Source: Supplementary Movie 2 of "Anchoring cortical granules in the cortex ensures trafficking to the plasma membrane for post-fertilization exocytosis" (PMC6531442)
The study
Cortical granules are secretory vesicles, about 200 nm across, that release their contents after fertilization, including ovastacin, an enzyme that acts on the egg's outer coat (zona pellucida) to prevent more sperm binding. The authors use live imaging of transgenic mouse eggs to examine granule behaviour near the plasma membrane.

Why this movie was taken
It is part of the basic description of granules in otherwise normal eggs carrying the ovastacin-mCherry transgene. The zona was removed and the egg was treated with SrCl2 to trigger exocytosis. Red is ovastacin-mCherry, marking cortical granules; grey is SiR-actin, marking F-actin. The plasma membrane dye CellMask (green) was also present, but no green is evident in the first and last frames. This is a small single-panel crop from one live confocal optical section close to the coverslip, one frame every 5 s, with the printed clock running from 0 to 105 s. Scale bar 2 µm.

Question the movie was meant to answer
What do individual cortical granules do over time, and how does their behaviour relate, if at all, to the F-actin signal around them?

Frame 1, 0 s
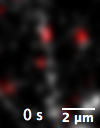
This is the cortex of a mouse egg, where cortical granules lie just beneath the plasma membrane among actin filaments. Work on mouse eggs shows that granules reach this layer during oocyte maturation by actin-dependent transport, then wait. At fertilization, calcium rises drive them to fuse with the membrane; the released ovastacin cleaves ZP2 in the zona, blocking further sperm binding. Here strontium stands in for sperm by provoking calcium rises, and with the zona removed the egg surface can be imaged close to the coverslip. The test is whether individual granules stay, move or release their cargo, and whether nearby F-actin bears on that.

At the start, several granules still hold ovastacin-mCherry as compact, well-separated spots. Their apparent width, well above 200 nm, reflects optical blur, so a spot could be one granule or a tight cluster. F-actin is uneven: a patchy strand runs between granules and a denser patch lies near a faint one. One granule overlaps the strand, another sits beside it, and the brightest has only weak actin at its edge. Such proximity could mean tethering or chance overlap. Dimmer granules may hold less cargo or lie slightly out of focus. One frame cannot show whether exocytosis has begun.

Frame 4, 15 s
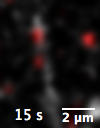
Most granules keep their ovastacin and hold to local positions for about 10 s. Then, by 15 s, two shift in opposite directions: the granule on the F-actin strand moves about 0.7 µm sideways while the brightest moves about 0.5 µm away from it, widening their gap from roughly 2 to 3 µm. Whole-egg drift cannot explain this, since the granule beside the strand and the one farther out move only about 0.2 µm.

The strand's upper part shifts with its granule, so actin stays against the same end of it. Their joint movement makes chance overlap less likely and suggests the granule is attached to, or caught in, a moving piece of cortical network, perhaps pulled by myosin. Cortical flow carrying both is equally possible. The brightest granule moves off the strand with only faint, patchy actin around it, so a thick bundle is not required for movement, but fine filaments could be.

The faint granule farther out loses about half its ovastacin signal between 0 and 5 s, then stays steady. The larger spot at 0 s reached the crop's edge and some signal remains there, so a second granule moving out is likeliest; focus change or partial release cannot be excluded.

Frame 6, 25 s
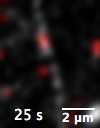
The cortex now carries three granules together. Between 15 and 25 s, the granule on the strand, its neighbour and the brightest granule move about 0.5-0.7 µm in roughly the same direction, and the nearby strand shifts with them. The granule farther out moves only about 0.2 µm on a different course, and the dense actin patch moves little, so rigid egg drift is a poor explanation. Local cortical flow, probably driven by actomyosin, fits better, though uneven deformation of the egg against the coverslip could do the same. The strand pair slows after 20 s while the brightest keeps going.

The on-strand granule overlaps F-actin more strongly at 20 s, then looks drawn out along the strand at 25 s, as expected if it is held by the filaments; a second granule or motion blur could also elongate it. The strand thins or breaks just beyond it, through remodelling or tilting out of focus. The brightest granule is not free of actin either: a short actin rod, about 1.4 µm long, lies just beside it at 20 s and faint actin borders it at 25 s, so it too may be moving with filaments. The tracked granules keep ovastacin through this interval, so exocytosis is still not evident.

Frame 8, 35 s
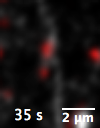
The on-strand granule now sits on the flank of the F-actin rather than within it. By 30 s the granule has barely moved, but the strand's upper part has shifted to one side and the two signals overlap less. By 35 s the granule has moved about 0.5 µm roughly along the strand, keeping actin at its edge and narrowing the gap to its neighbour from about 1.8 to 1.4 µm. This suggests a loose or changing attachment, perhaps sliding along the filaments, rather than being locked in place.

The brightest granule moves about 0.5 µm over the 10 s in much the same direction with a faint actin rim on its outer side, so shared cortical flow still fits. The neighbour hardly moves, while the dense actin patch travels about 1 µm on another course, so the cortex is deforming unevenly.

The strand's gap has closed, making lasting severing unlikely; filament rearrangement or focus could explain it. The tracked granules retain ovastacin, so there is still no clear exocytosis.

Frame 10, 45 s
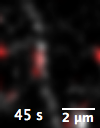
The on-strand granule closes on its neighbour along the F-actin, which supports the idea that filaments guide or carry it. The movement is uneven: the pair narrows from about 1.4 to 1.2 µm by 40 s, then to about 0.7 µm by 45 s as the upper granule moves about 0.6 µm. Both granules and the nearby strand shift to the same side, while the upper granule also advances along the strand. Network movement plus sliding fits, perhaps through myosin or actin turnover, but local compression of the cortex could also bring the pair together.

F-actin first concentrates beside the upper granule, then overlaps it and caps its trailing end, so its contact with actin is changing, not lost. At 45 s a faint side filament reaches the strand just above the pair, at a kink, which suggests a sideways pull from a neighbouring part of the network. That filament leads toward another granule, which moved partly into the crop at the opposite edge by 40 s.

The pair's joined ovastacin signal shows proximity within optical blur, not granule fusion. Both keep their cargo; the brightest granule is only clipped by the edge of the crop, so its weaker signal is not exocytosis.

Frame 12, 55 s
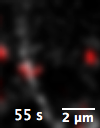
The granule pair is carried sideways with the F-actin strand while its two spots turn around it, as expected for cargo loosely tethered to a moving network. Beside the pair, the strand shifts about 0.4-0.5 µm by 50 s and as far again by 55 s, and the pair goes with it. The spots change from lying along the strand to sitting on either side of it, one overlapping actin strongly and the other barely. The lower spot is now the slightly brighter at 50 s and the two cannot be told apart, so either could have slid past the other; a third granule coming into focus is also possible. Their renewed separation argues against lasting fusion.

The brightest granule, now the distant one, moves about 0.5 µm the same way and comes fully back into the crop with its ovastacin undiminished. The faint granule low on the opposite side also moves that way, reaching the crop's edge by 55 s, so its fading there is mostly clipping rather than release. The granule higher on that edge hardly moves and the dense actin patch goes the other way. Regional cortical flow, probably actomyosin-driven, fits best. No clear exocytosis is visible.

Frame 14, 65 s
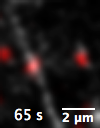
The F-actin strand springs back across the cortex and carries the on-strand granule onto its partner, so the pair's two spots collapse into one. They stay separate at 60 s, one on the strand and one off it. By 65 s the strand has shifted about 0.4-0.5 µm toward the off-strand granule, and a single compact ovastacin spot lies on it, about 0.65 µm from the former on-strand position but only about 0.2 µm from the off-strand one. The strand and its cargo thus seem to have moved to a nearly stationary granule. The kinked, broken-looking strand becomes straighter and more continuous, as if tension, perhaps from myosin, pulled it taut. The merged spot keeps roughly the combined ovastacin signal of the two, so overlap within optical blur is likelier than release of one.

The distant granule first shifts slightly, then moves about 0.7 µm toward the strand by 65 s, opposite to the pair, so the single regional flow I favoured no longer suffices. F-actin now appears at both its ends and caps one more strongly after the move. That suggests a short filament bundle carries or holds it, though the cap lies partly beside its path, giving no clear sign of an actin tail pushing it.

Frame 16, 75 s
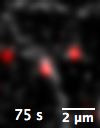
The F-actin strand buckles where the granules attach, and its lower part carries them sideways. Until 70 s they and the lower strand shift little; by 75 s both swing about 0.7-1 µm the same way while the upper strand lags, putting a bend beside the granules. This abrupt, shared step supports tethering to a locally pulled network, probably by actomyosin, and shows that the tautness at 65 s was brief.

The pair's ovastacin spot broadens across the strand at 70 s, as two overlapping granules would, then becomes compact again on the strand at 75 s. Its combined signal does not fall, so both granules have probably kept their cargo and merely lie closer together or one above the other.

The distant granule moves nearly 0.6 µm toward the strand by 70 s, then drifts back about 0.2 µm as actin gathers more strongly around it, mainly on the side facing the strand. A faint actin band lies between it and the pair at 70 s, perhaps a link between them. Their gap falls from about 3 to 2 µm, but its last part closes because the pair swings across, so the band need not be drawing the distant granule in.

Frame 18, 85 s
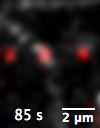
The granule pair travels along the F-actin strand into its bend, which strengthens the case for sliding or hauling along filaments. Its merged ovastacin spot advances about 0.4-0.5 µm in each 5 s step, roughly 0.09 µm/s, from just below the bend at 75 s to the bend by 85 s. The strand where it travels shifts sideways much less, about 0.1 µm by 80 s, and the lower strand swings only about 0.3 µm in 10 s, so sideways network movement cannot account for the advance. A filament sliding lengthwise with its cargo could look the same. By 85 s the upper strand has broken into beads, through remodelling or tilt out of focus, yet actin still flanks both ends of the spot.

The distant granule keeps moving away, about 0.5 µm from the strand toward a diffuse actin patch, so the gap to the pair widens from about 2 to 2.4 µm. This weakens my idea of an actin link drawing them together. The granule on the far side hardly moves, so whole-egg drift is unlikely. The pair looks slightly dimmer by 85 s, but the other two granules dim by a similar fraction, which points to focus rather than cargo release.

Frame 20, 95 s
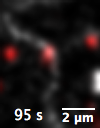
The granule pair stays anchored at the bend of the F-actin strand, advancing only about 0.2-0.3 µm in 10 s, so the run of 0.4-0.5 µm steps has slowed. Its ovastacin resolves again into a bright lobe on the strand and a dimmer one beside it at 90 s, and both persist at 95 s. Two granules still holding cargo is the likeliest reading. The beaded upper strand is continuous by 95 s and the lower strand kinks, pointing to remodelling or focus change rather than lasting breakage.

The distant granule speeds up, moving about 0.3 and then 0.7 µm away from the strand, with diffuse actin mainly at its leading side. A faint actin branch now runs from near the pair at the bend toward this granule at 90 and 95 s, so the two may share a branched network, even though their gap is widening to about 2.7 µm. The granule could be moving out along that branch or with it; either fits better than a pushing actin tail. A very dense actin focus nearby shifts about 0.8 µm in a broadly similar direction after 90 s, so local cortical flow may carry both. The granule on the far side barely moves. No clear exocytosis is visible.

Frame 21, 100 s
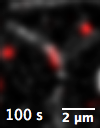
The granule pair moves with its F-actin strand and lines up along it, which fits cargo held by filaments. Between 95 and 100 s its centre shifts about 0.4 µm, and the strand just below moves a similar distance the same way. The two lobes give way to one elongated ovastacin spot about 1.3-1.4 µm long, its axis turned to follow the strand. Probably the dimmer granule has been drawn into line as tension straightened the upper strand, although overlap in blur could hide it. A gap opens just below the pair, but earlier gaps closed again, so severing is unproven.

The distant granule darts about 0.8 µm, mostly sideways to its previous course. The faint actin branch seen at 95 s has become a broader band that runs from beside the pair out past the granule, which now lies on its flank. The granule may thus have slipped off the branch or been pulled aside from it; a sideways sweep of the band could have helped. The dense actin focus instead slips out of the crop in another direction, so the shared flow I proposed at 95 s now looks unlikely. The far-side granule barely moves. All three spots keep ovastacin, giving no clear exocytosis.

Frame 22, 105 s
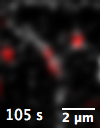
The granule pair stretches out along its F-actin strand, and its ovastacin resolves into two lobes about 0.9 µm apart, so the single spot at 100 s was most likely two overlapping granules. The lower lobe advances while the upper stays near the strand's continuous part, and actin overlaps both. Unequal sliding or stretching of the network could separate them. Each lobe looks dimmer, but the signal is spread over a longer area, so this is not evidence of release. The gap below the pair persists, though tilt out of focus could still explain it.

The distant granule reverses again, moving about 0.9 µm toward the pair and reaching the faint actin band that lay beside it. Actin now caps mainly its leading side, which fits capture or pulling better than a pushing tail. The far-side granule barely moves.

Over 105 s, the granules move in bursts, often with F-actin, but this correlation cannot prove that actin drives them. All tracked granules appear to keep their cargo.

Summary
In mouse eggs, cortical granules wait in the actin-rich cortex until calcium rises trigger fusion with the membrane and ovastacin release. Here, strontium provides the trigger, but none of the main granules clearly releases its cargo over 105 s; in a companion movie of whole eggs, granules are lost over tens of minutes. They instead move in bursts through a deforming F-actin network. A granule on an F-actin strand and its neighbour start about 1.7 µm apart, close to roughly 0.7 µm by 45 s, and overlap in one spot at 65 s with little loss of signal. This pair swings with the strand by 75 s, advances along it to a bend by 85 s at about 0.09 µm/s, and resolves along it about 0.9 µm apart at 105 s. The brightest granule moves to the crop's edge, returns fully by 55 s, and repeatedly changes direction with changing actin beside it. A left-hand granule, at the edge from 40 s, barely moves. A faint granule low on the left loses half its signal by 5 s, probably as a second one leaves the crop, and itself moves out of the crop after 55 s.

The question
The movie answers this partly. Individual granules differ: some move in short, reversible bursts, while others stay almost put. For the pair, the relation to F-actin is clear: it shifts with the strand (45-55 and 75 s), and from 75 to 85 s it advances along a strand that shifts sideways much less. That supports tethering plus movement along actin. In other work, mouse oocyte granules bind actin between runs and are moved along it by myosin Va (PMC5187413). The brightest granule's link is weaker: its nearby actin is faint until about 60 s, then stronger, including a branch toward the pair from 90 s. Cause remains unproven, because cortical flow or lengthwise filament sliding could move both. One blurred optical section also cannot settle contact or exocytosis.

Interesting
First, two granules share a strand, overlap at 65 s and separate by 105 s. At 65 s the strand seems to carry one onto the other. This could mean independent attachments without lasting fusion. I am moderately confident, because spot identities blur. Super-resolution tracking or photoconverting one granule could test it.

Second, the left-hand granule stays within about 0.4 µm between 65 and 105 s, while granules 2-4 µm away move farther. It may be docked at the membrane. The difference is clear, but docking is a guess. TIRF imaging with a membrane marker, followed until release, could test whether still granules fuse first.

Third, the strand bends beside the pair around 75-85 s, and F-actin gathers at the brightest granule's edges from 65 s. Granules might anchor filaments, or recruit actin or myosin; a companion movie shows myosin IIA on many granules. My confidence is low, since remodelling or tilt could mimic both. Fast three-dimensional imaging, laser cutting of the strand, and acute myosin or actin-assembly inhibition could separate these.

